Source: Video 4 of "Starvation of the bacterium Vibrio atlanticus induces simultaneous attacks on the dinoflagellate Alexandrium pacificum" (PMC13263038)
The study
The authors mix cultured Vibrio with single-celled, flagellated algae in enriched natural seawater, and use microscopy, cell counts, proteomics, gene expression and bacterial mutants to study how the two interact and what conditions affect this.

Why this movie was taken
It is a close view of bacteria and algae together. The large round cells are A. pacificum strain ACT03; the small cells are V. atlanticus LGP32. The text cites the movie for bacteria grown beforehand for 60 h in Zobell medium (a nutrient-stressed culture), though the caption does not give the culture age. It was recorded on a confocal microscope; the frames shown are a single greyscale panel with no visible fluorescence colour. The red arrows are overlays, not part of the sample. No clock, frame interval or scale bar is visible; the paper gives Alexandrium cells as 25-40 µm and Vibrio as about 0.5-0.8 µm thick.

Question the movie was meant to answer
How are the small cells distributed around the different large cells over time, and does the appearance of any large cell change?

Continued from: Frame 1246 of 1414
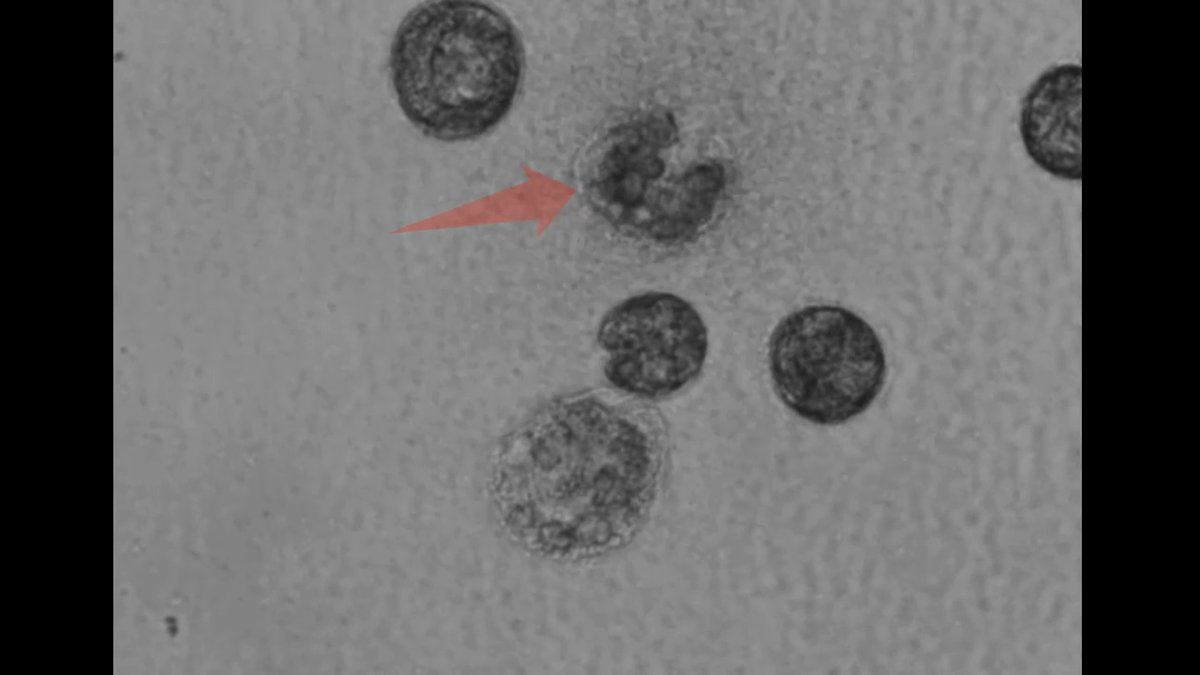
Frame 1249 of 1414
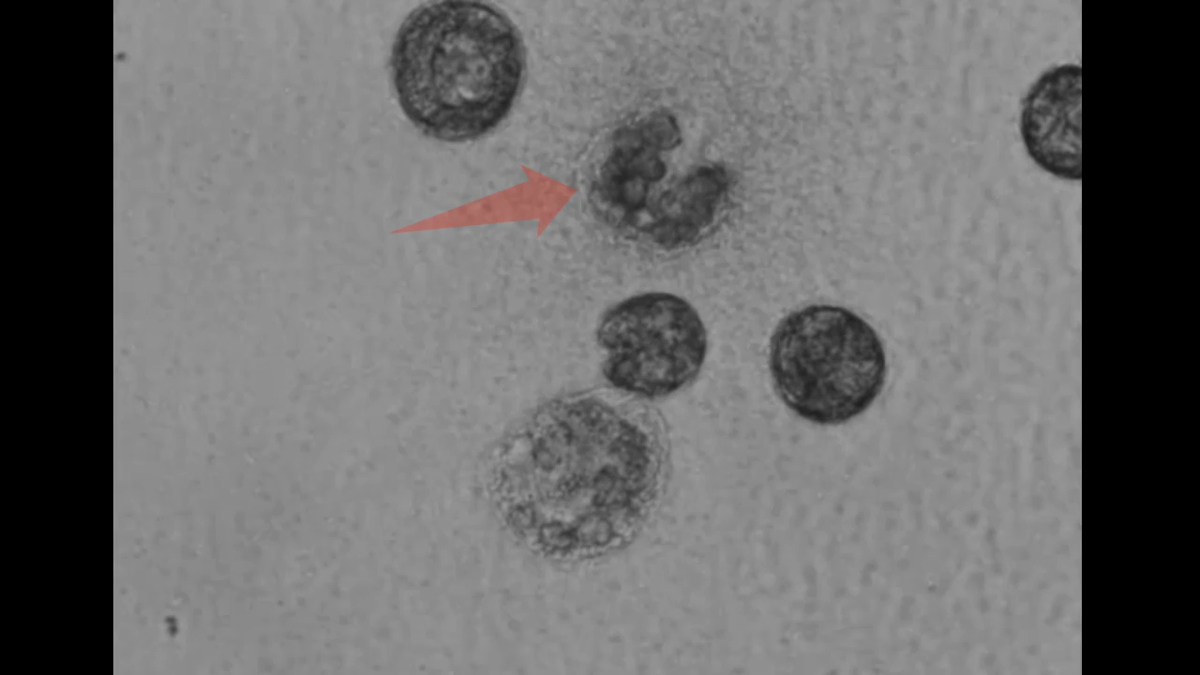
The ruptured alga shows no clear further breakdown over these few frames; it shifts slightly as one body, with no measurable turn. The cleft looks a little deeper, a pale body along the closed side fades and the layered fringe looks clearer beneath the clump, but the whole field brightens by about 4% at this moment, stationary algae and empty water included. These small differences therefore say little about organelles or envelope, and the fringe's apparent thickness on any one side is a poor measure of envelope loss.

The Vibrio-like halo stays around the clump and beyond its mouth, with its specks again completely rearranged, as expected of moving bacteria, though so short an interval cannot test whether they are accumulating. The smaller dense cell barely moves, its notch unchanged, and the compact algae still attract no comparable crowd.

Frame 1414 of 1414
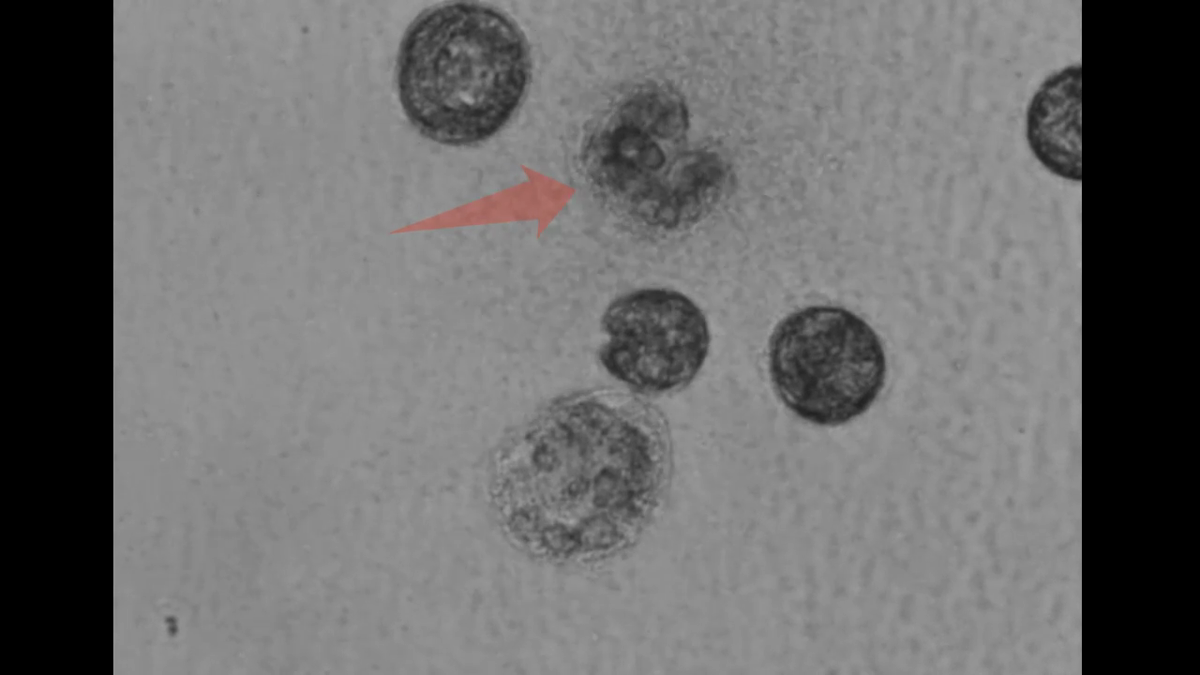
The ruptured alga's contents lose some fine definition, mostly in the first half of the interval, while one globule beside the cleft stands out as a dark rim around a pale centre. They do not clearly lose pigment: the clump's overall darkness falls only slightly, about as much as in the stationary algae. The clump turns a little more in the same sense early on and then drifts slightly away from the smaller dense cell, so tilt or lifting out of focus could give much of the blur. The arms stay joined, so the contents have not dispersed. A granular fringe now shows more evenly around them, probably Vibrio mixed with loosened envelope, within the persisting halo.

The older remnant keeps its modest fringe of moving specks, well below the halo, and the dense algae remain intact without a crowd of their own; the smaller cell's notch sharpens slightly but shows no leakage. Over the movie, Vibrio-like specks gather selectively around an alga that has already opened, and the crowd grows and widens as it breaks down. That fits attraction to leaking nutrients and possible bacterial digestion, but does not show what caused the initial damage.

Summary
*Vibrio atlanticus* is a small, motile bacterium that can generally follow dissolved nutrients; *Alexandrium pacificum* keeps its own contents inside a membrane and cellulose-plated theca. At frame 1, four algae are dense and sharp-edged. One is already a pale, granular remnant with a loose fringe of moving specks, and another has a pale gap beneath its rim. That rim fades on one side mostly before frame 60, leaving C-shaped contents by frame 178. Moving specks then increase outside the opening from about frame 100, and by frame 355 a halo of Vibrio-like specks surrounds this alga, while the older remnant has lost most of its own moving fringe. Leaking nutrients probably attract and hold the bacteria. The halo goes on thickening and widening until about frame 1246. From about frame 355 to 886 the alga's contents separate into rounded bodies, by self-digestion, bacterial enzymes or both. They also turn by about 30 degrees between frames 355 and 532, and by roughly another 105 degrees after frame 886, always in the same sense, still bound together. By frame 1414 the contents have lost fine definition without clearly losing pigment. The dense algae remain intact without a comparable crowd. Times are frame numbers because the movie shows no clock.

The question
The movie answers this partly. The specks are distributed unevenly and the distribution changes. At frame 1 they are densest at the older remnant; by frame 355 they are densest around the ruptured alga, where the halo keeps growing. The remnant's fringe is lowest around frames 265 to 445, then returns to about its starting strength by frames 886 to 985, though always well below the halo. The dense algae gain no crowd of their own: at the larger cell of the pair, specks increase mainly on the side facing the ruptured alga. The ruptured alga clearly changes, from a nearly round cell at frame 1 to an open, lumpy C at frame 532 and a blurred, still-joined clump at frame 1414. Individual bacteria are not resolved, but the specks rearrange completely between successive images, and an alga shedding its contents in bacterial supernatant (the authors' Video 5) has no such halo, so leaked debris alone is unlikely. The visible crowd follows rim failure, so the movie does not show that bacteria caused it; Video 5 and work on another Vibrio (PMC3953379) leave secreted factors possible.

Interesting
1. The older remnant loses its moving fringe as a halo builds around the newly opened alga, then regains a weaker one. Vibrio may move between algae and return. The authors' Video 2 shows a GFP-labelled swarm leaving one alga for its neighbour within about half a minute and later gathering at the first again, but those algae still keep their red signal, so visible rupture may not be required. The order here is fairly clear; transfer is a guess. Fluorescent bacteria could be tracked after laser-opening one alga, using non-chemotactic mutants as controls.

2. The ruptured alga turns in one sense from frame 934 to about 1300, and the smaller dense cell drifts and turns with it from about frame 985 to 1186, while neighbouring cells stay put or drift the other way. Collective swimming may stir the water and spread nutrients. The shared motion is clear, but its cause is uncertain. Tracer beads with motile, non-motile or no bacteria would separate stirring from convection.

3. The smaller dense cell has a pale patch at frame 1 and a distinct notch from about frame 475 onward, yet attracts no crowd of its own despite lying in the edge of the halo. The notch could be a normal groove brought into view as the cell rolls, or an early defect; I favour the groove, with low confidence. Thecal and membrane-permeability dyes, with longer imaging, could distinguish these.

